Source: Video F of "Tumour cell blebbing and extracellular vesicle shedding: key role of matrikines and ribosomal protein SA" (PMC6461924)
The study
The authors treat cultured human cancer cells with elastin degradation products (EDPs, soluble peptides made from purified bovine elastin) and examine cell shape, the cell surface, signalling and the receptor involved.

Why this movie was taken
It appears to belong to a set of four (E to H) comparing cells with or without EDPs and with or without EGCG, a green tea polyphenol; this one is captioned as EDPs, with no mention of EGCG. The cells are human HT-1080 fibrosarcoma cells stably expressing GFP-Hsp90 (green), which shows where this chaperone protein is. Single panel showing a field of several cells, with no labels, clock or scale bar. The methods for live imaging give cells on a dish, 50 µg/mL EDPs, a spinning disk confocal with a 63x objective, and z-stacks about every 22 s for 20 min; whether these settings apply to this 81-frame file is unsure, as is the moment EDPs were added.

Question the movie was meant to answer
Do the shape and surface of the cells, and the distribution of GFP-Hsp90, change over time in the presence of EDPs without EGCG, and if so how?

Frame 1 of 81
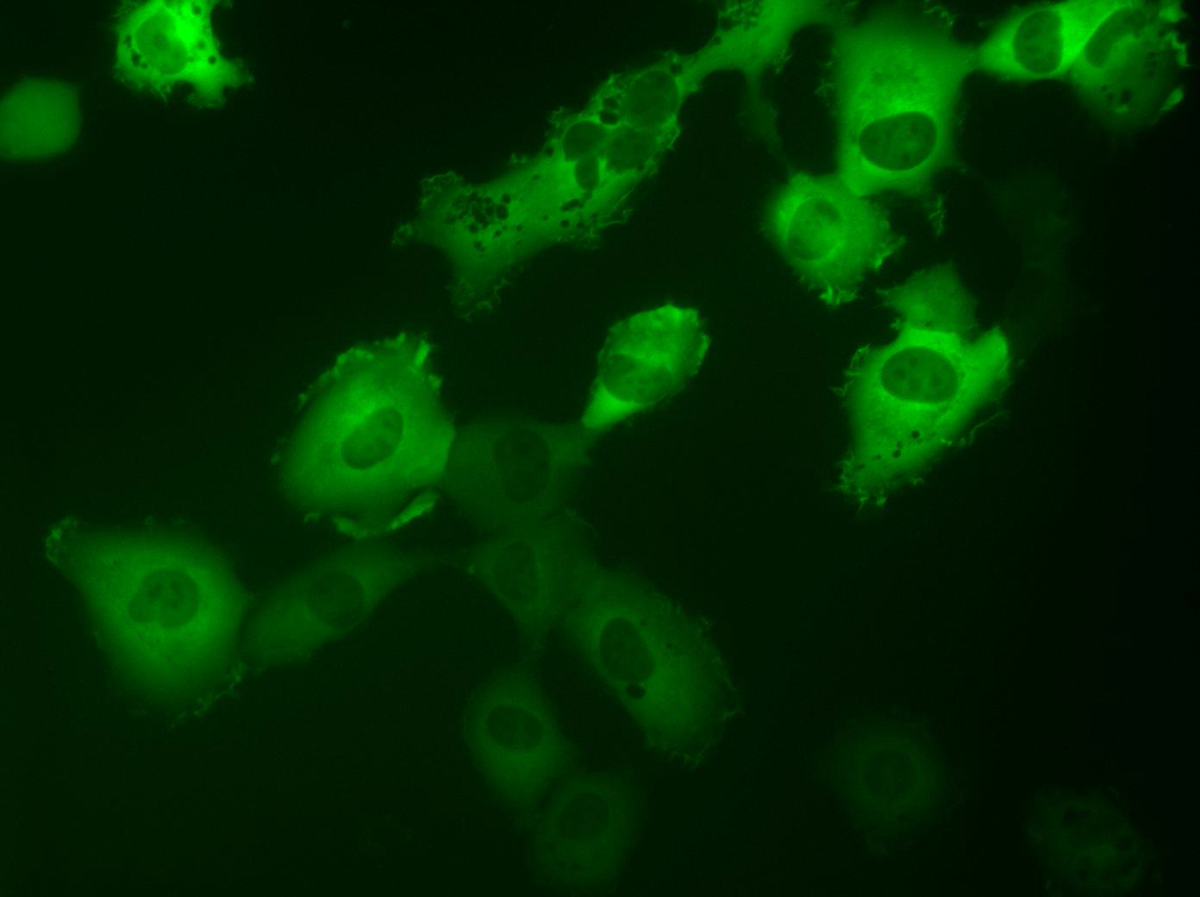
These HT-1080 fibrosarcoma cells carry GFP-tagged Hsp90, an abundant ATP-driven chaperone that helps fold and stabilise client proteins, including many kinases that act in signalling and motility. Elastin peptides, released when matrix is degraded, are known from other work to act through cell-surface receptors and to promote protease production and invasion in several tumour cells. The movie asks whether cells exposed to them, without EGCG, remodel their edges or redistribute the chaperone.

The cells are attached and mostly spread, some polygonal and some elongated, with several touching neighbours. GFP-Hsp90 fills the cytoplasm and is lower in the nuclei, where still darker spots are probably nucleoli; round cytoplasmic gaps in some cells are probably vacuoles that exclude it. One long cell body seems to hold several nuclei, or else is a tight cluster. Expression varies widely between cells.

Many margins already bear short, spiky or folded projections, probably actin-driven ruffles and filopodia or retraction fibres. Their brightness need not mean Hsp90 recruitment, because folded edges stack more cytoplasm in the light path. The compact, tapered cell near the centre looks polarised, with a ruffled broad end. Since the time of peptide addition is unknown, this may not be an untreated baseline.

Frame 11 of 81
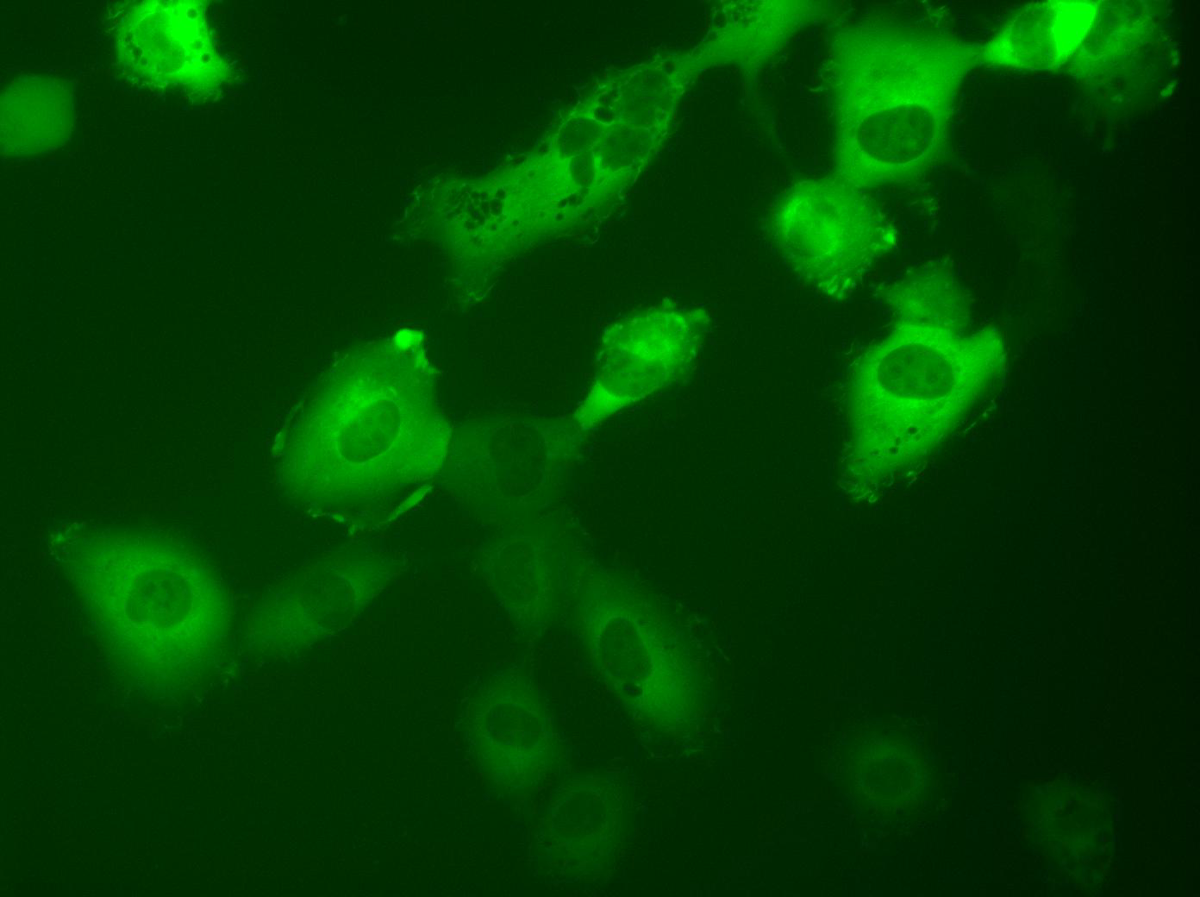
The cells are drawing in and compacting their edges rather than spreading. In the large oval cell, the ragged projections at one corner gather into a dense knob, and the broad fold along the opposite margin narrows to a thin band. This probably reflects actin-rich ruffles folding back as actomyosin contracts. The low-expressing elongated cell near it loses much of its thin process toward its neighbour. The large teardrop-shaped cell beside that one also loses marginal ruffles and about a tenth of its area, mostly in width. The long multinucleate cell has fewer and shorter spikes, although a small focus change could hide fine projections.

The small cell beneath the polygonal one gathers its marginal spikes into blunt clumps while its nucleus becomes less distinct, as expected if the body thickens. In the cluster at the upper edge, one region brightens steadily, probably by contraction or overlap.

GFP-Hsp90 remains cytoplasmic and low in most nuclei. The bright knobs fit locally thicker cytoplasm as well as Hsp90 recruitment, and the general haze fluctuates, so brightness alone shows no chaperone change. Without a control here, EDPs cannot be assigned as the cause.

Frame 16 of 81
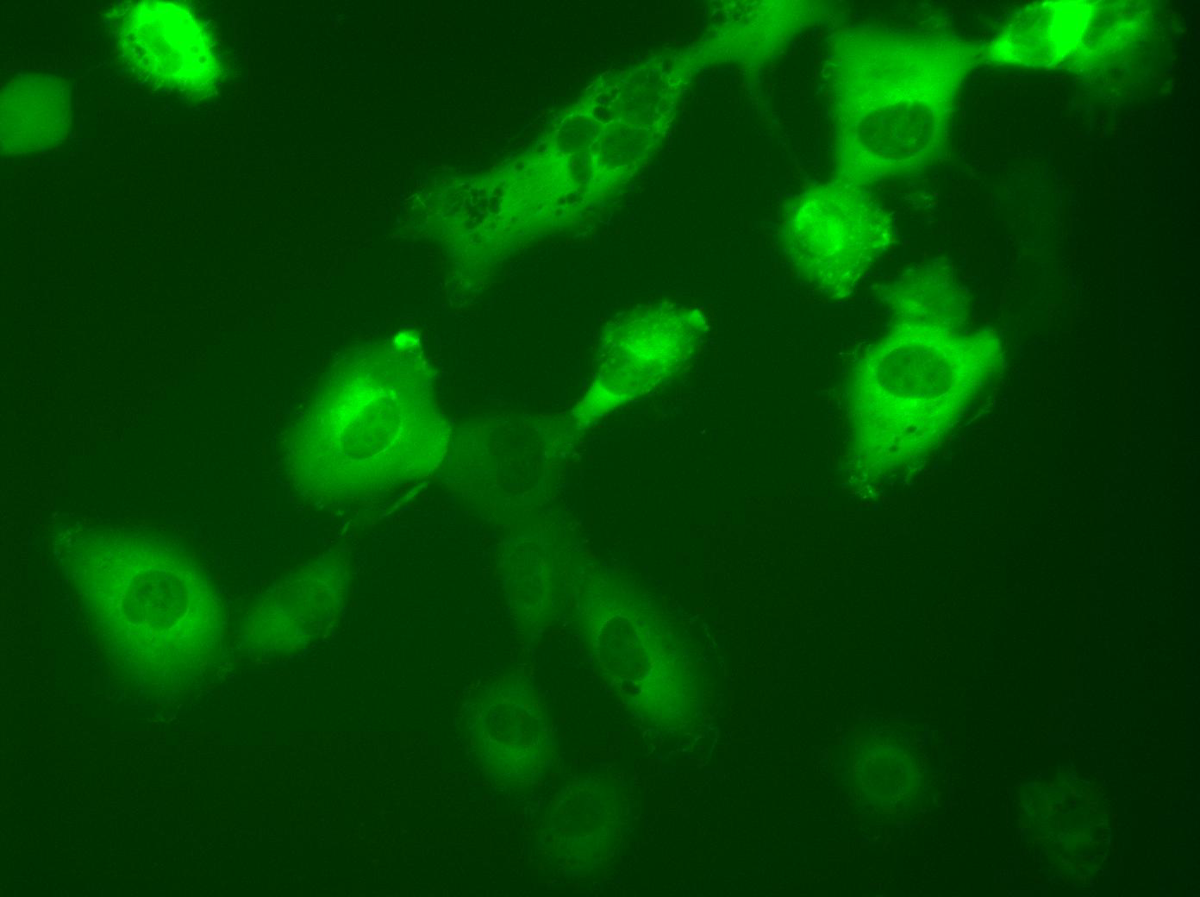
Contraction is now pulling cell bodies inward, and it differs from cell to cell. The large oval cell withdraws its lower and outer margins, while its cytoplasm brightens beside the nucleus, as expected if the same volume is packed into a thicker body. The narrow strip along its lower edge stays nearly in place as the body retreats, so it is more likely a still-attached edge remnant or retraction fibre than the folded-back ruffle suggested earlier.

The low-expressing elongated cell nearby progressively shortens from the end facing its neighbours, and its nucleus becomes harder to see. The vacuolated cell at the upper left and the outer cell of the upper cluster also compact. Probably actomyosin tension is outpacing adhesion, but the polygonal and multinucleate bodies barely change.

GFP-Hsp90 stays cytoplasmic, with no clear nuclear entry. Some fading of fine spikes may be a focus shift, but that would not explain the displaced margins.

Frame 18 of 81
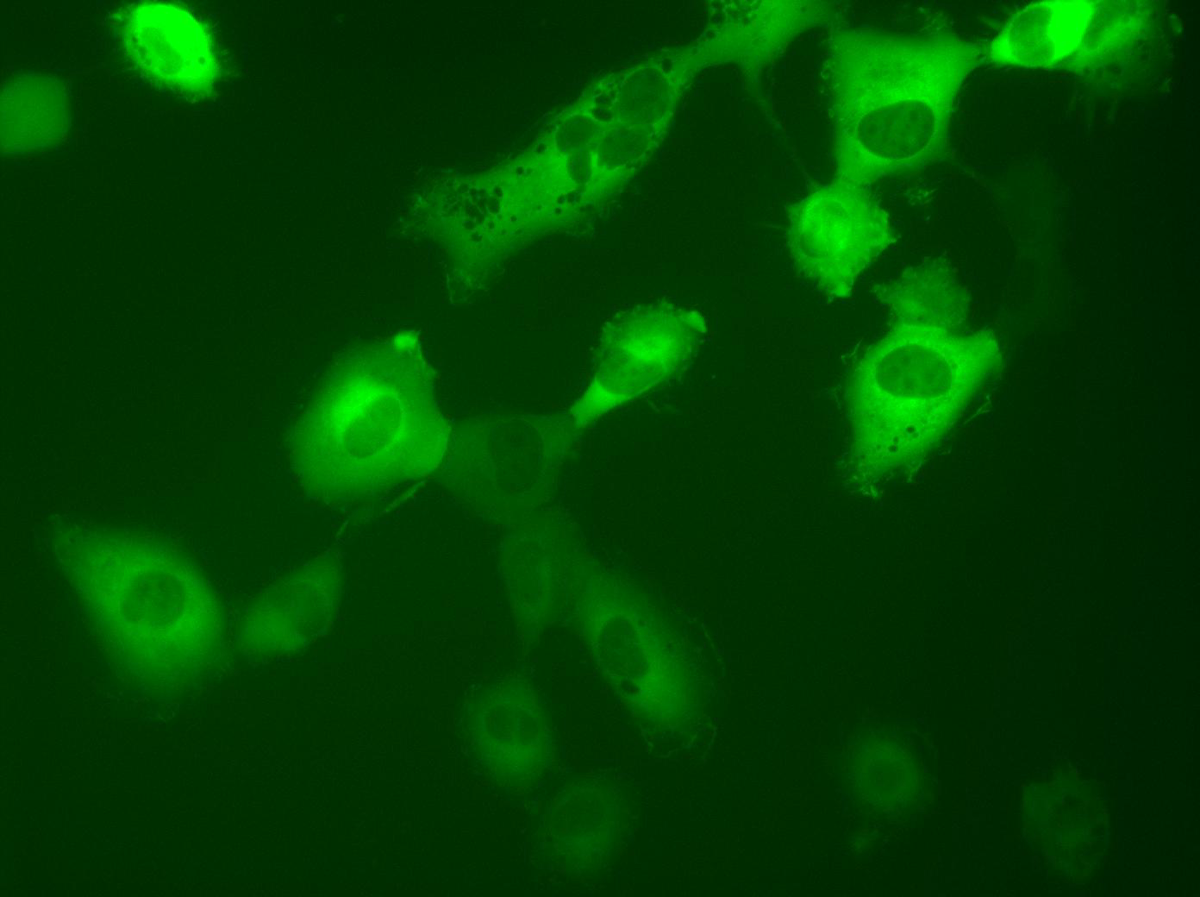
The oval cell and its low-expressing elongated neighbour are still retracting slowly, while the rest of the field holds its shape. The oval cell's outer margin moves slightly further inward and its cytoplasm stays bright beside the nucleus. The elongated cell shortens again, with a thin strand still running from its tip to the strip left along the oval cell, probably a retraction fibre held by remaining adhesions.

Elsewhere, most of the change fits a focal shift toward the dish. The multinucleate cell shows crisp vacuoles and edge spikes again, and fine spikes reappear around the small cell beneath the polygonal one, whose nucleus is clearer. The spike loss noted at frame 11 in these two cells was therefore probably largely defocus.

Bright dots over the small and tapered cells fade at the same time, so they are more likely upper-surface ruffles or projections leaving focus than Hsp90 clusters dispersing. GFP-Hsp90 remains cytoplasmic.

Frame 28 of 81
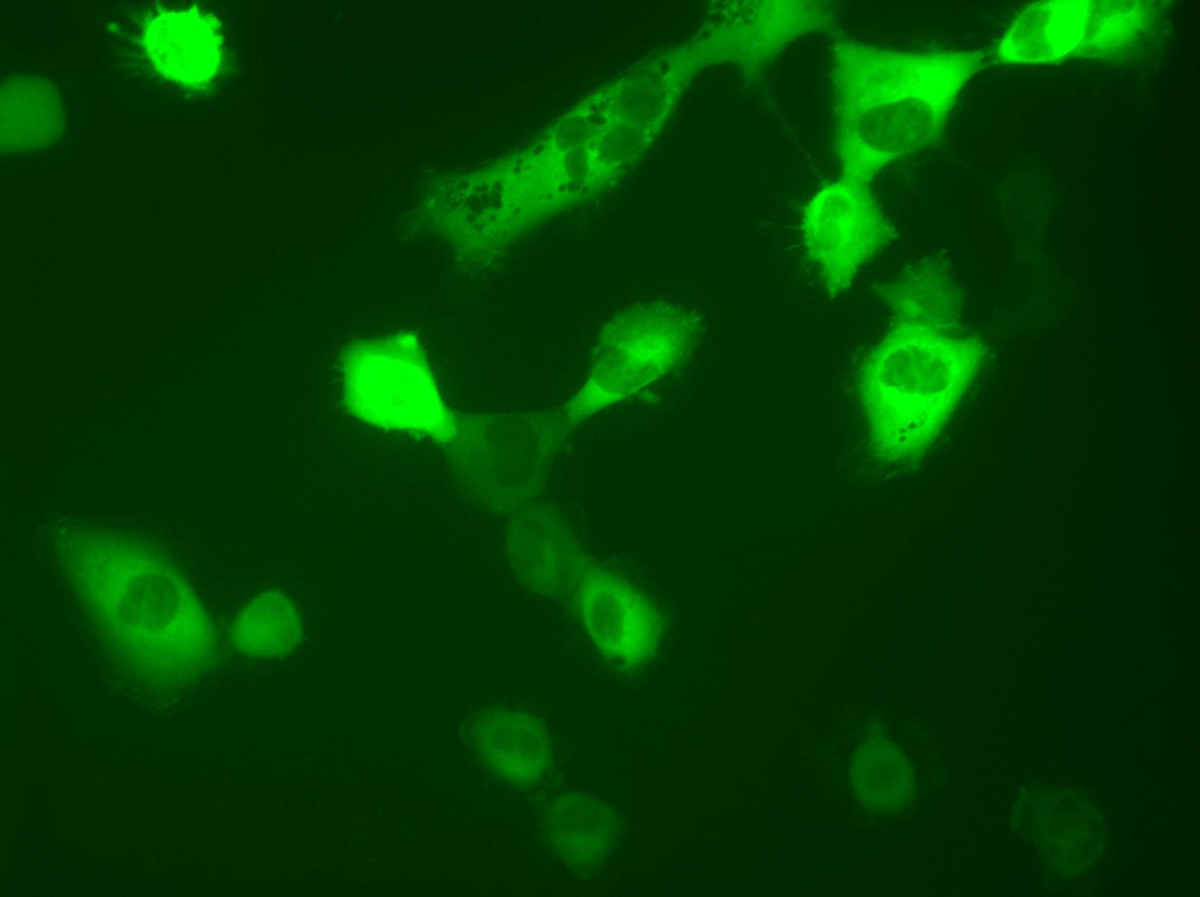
Retraction has changed from slow withdrawal to abrupt collapse in individual cells, as expected when adhesions under actomyosin tension fail and the body recoils. At frame 21 the low-expressing elongated cell loses its strand to the strip beside the oval cell, supporting a tensed retraction fibre. One frame later both cells recoil: the elongated cell rounds, and the oval cell snaps inward, its area roughly halving within two frames while the strip is swept up. The close timing suggests that one failure released both, though chance is possible.

Others follow: the dim cell below the bridging one withdraws its tail, then the elongated cell beside it shortens sharply between frames 26 and 28. The bright vacuolated upper-left cell rounds up, leaving radiating spikes that are probably retraction fibres. Cells without sudden recoil also shrink steadily: the polygonal and small spiky cells each lose about a fifth to a quarter of their area, and the teardrop cell narrows further.

GFP-Hsp90 brightens where cells collapse, probably from greater thickness, and saturation hides any nuclear change in the oval cell. Such staggered rounding, with interphase-like nuclei in several cells, argues against mitosis; EDP-driven contractility, light damage or other stress remain possible.

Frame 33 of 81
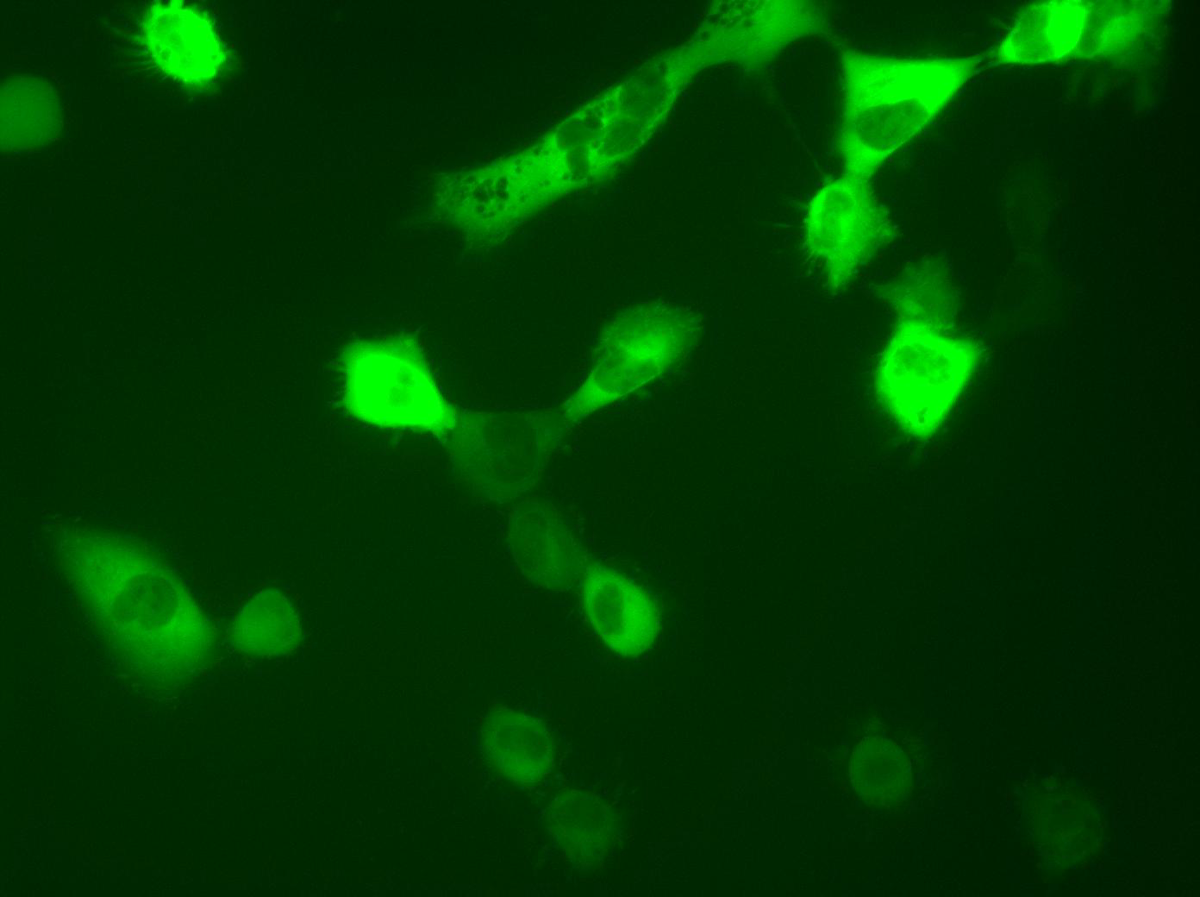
Contraction that had been gradual in several cells now becomes marked. The vacuolated cell below the small spiky cell, already shrinking, withdraws its lower tip and side over successive frames and loses about a third of its area, mostly by frame 31, while its cytoplasm brightens as the body thickens. Its thin, jagged upper lobe barely moves, so that part probably keeps its adhesions, unless it belongs to a neighbour.

The multinucleate cell gradually pulls in its free end and narrows. The polygonal cell's outer side draws inward between still-anchored corners, and its nucleus narrows, as expected if tension squeezes it. The outer cell of the upper cluster leaves streaks as its margin recedes, probably retraction fibres. The oval cell has stopped collapsing; its knob flattens and short spikes line its edge. The tapered cell changes little. The large teardrop cell has become a spindle, about a third narrower than at the start but equally long, so it too contracts, only slowly and without recoil.

GFP-Hsp90 now partly veils the contracted vacuolated cell's nucleus, but overlying cytoplasm could explain this; the polygonal cell's nucleus stays dark, arguing against general nuclear import.

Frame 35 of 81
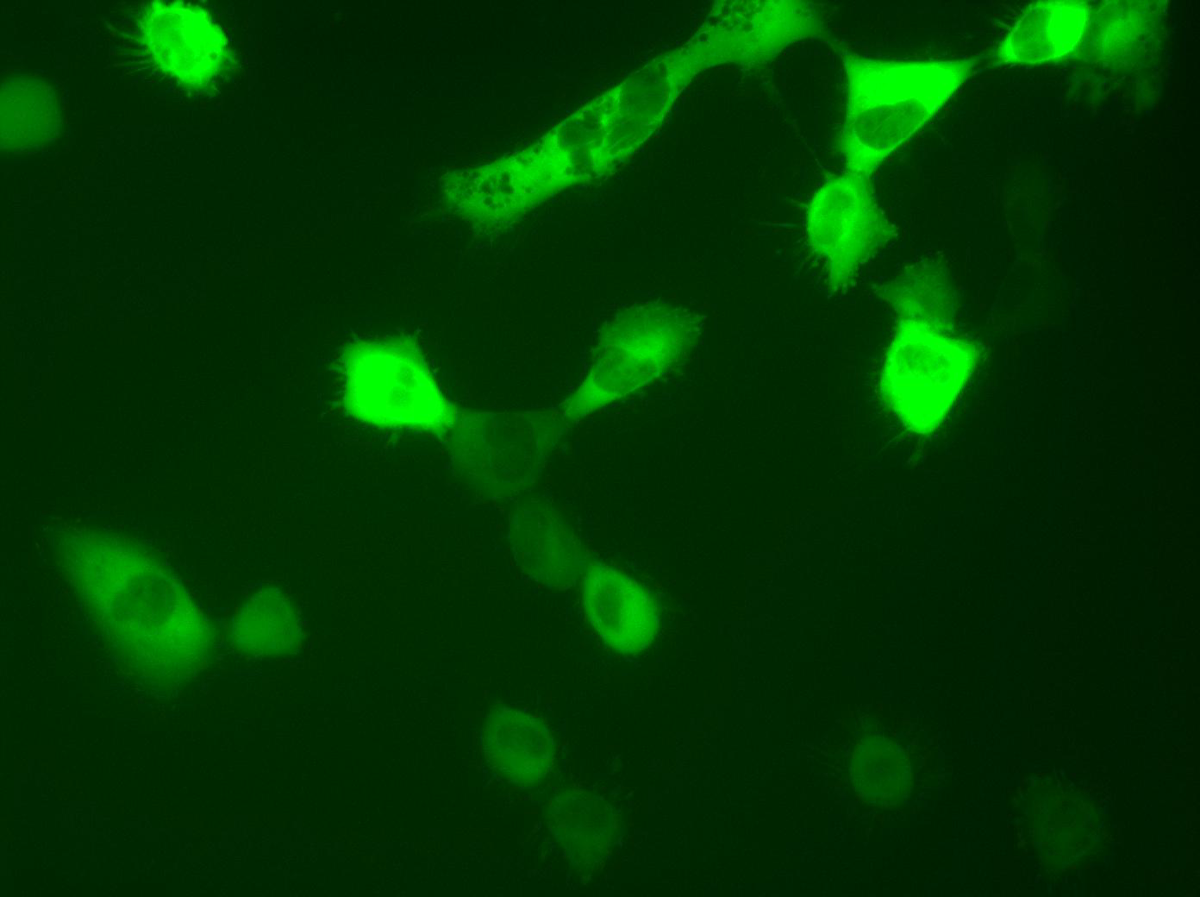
The cells keep contracting slowly, with no new collapse, and what they leave behind shows where they still hold the dish. The multinucleate cell draws its free end and lower corner slightly further inward. The vacuolated cell below the small spiky cell pulls in a little on its lower left side and leaves thin strands beyond its tip, probably retraction fibres on surviving adhesions. Its jagged upper lobe still holds. The outer cell of the upper cluster keeps finger-like streaks at its receded margin, consistent with the same process.

The oval, tapered and large spindle cells are nearly unchanged. Fringes on the tapered and small spiky cells look crisper, but a slight focus shift toward the dish explains this better than new filopodia, since vacuole and nuclear edges sharpen too.

GFP-Hsp90 remains cytoplasmic. The small spiky cell's nucleus stands out more clearly, which favours out-of-focus cytoplasm as the cause of its earlier veiling and gives no sign of nuclear import.

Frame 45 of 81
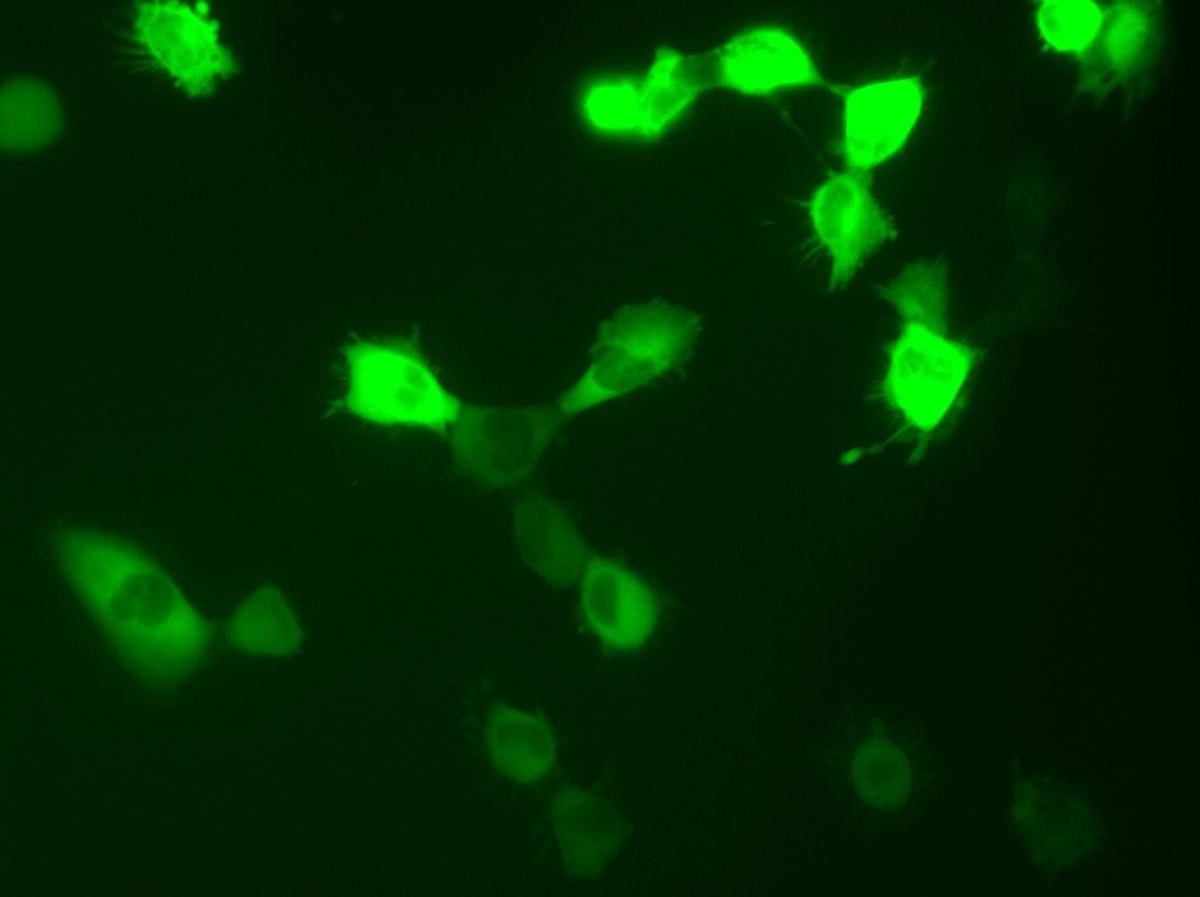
Tension held between neighbouring cells is now released in a second wave of collapse. At frame 39 the polygonal cell loses its bridge to the upper cluster; it then springs into a compact body, while the cluster cell at the other end rounds up by frame 40. This timing suggests that the shared attachment failed and both recoiled, although which contracted first is unresolved.

The long multinucleate body recoils from its free end over the same frames, then by frame 45 separates into thick lobes joined by narrow necks. This favours the tight cluster of cells suggested as an alternative at frame 1, though one cell constricting unevenly remains possible.

The vacuolated cell below the small spiky cell gains a thin process with a swelling tip, probably cytoplasm entering a retraction fibre rather than new migration. The tapered cell holds its shape, and the large spindle cell goes on narrowing slowly, by several per cent.

GFP-Hsp90 brightens strongly in the collapsed bodies, consistent with thickening. The oval cell's nucleus is darker than its cytoplasm, so its earlier saturation did not hide lasting nuclear accumulation.

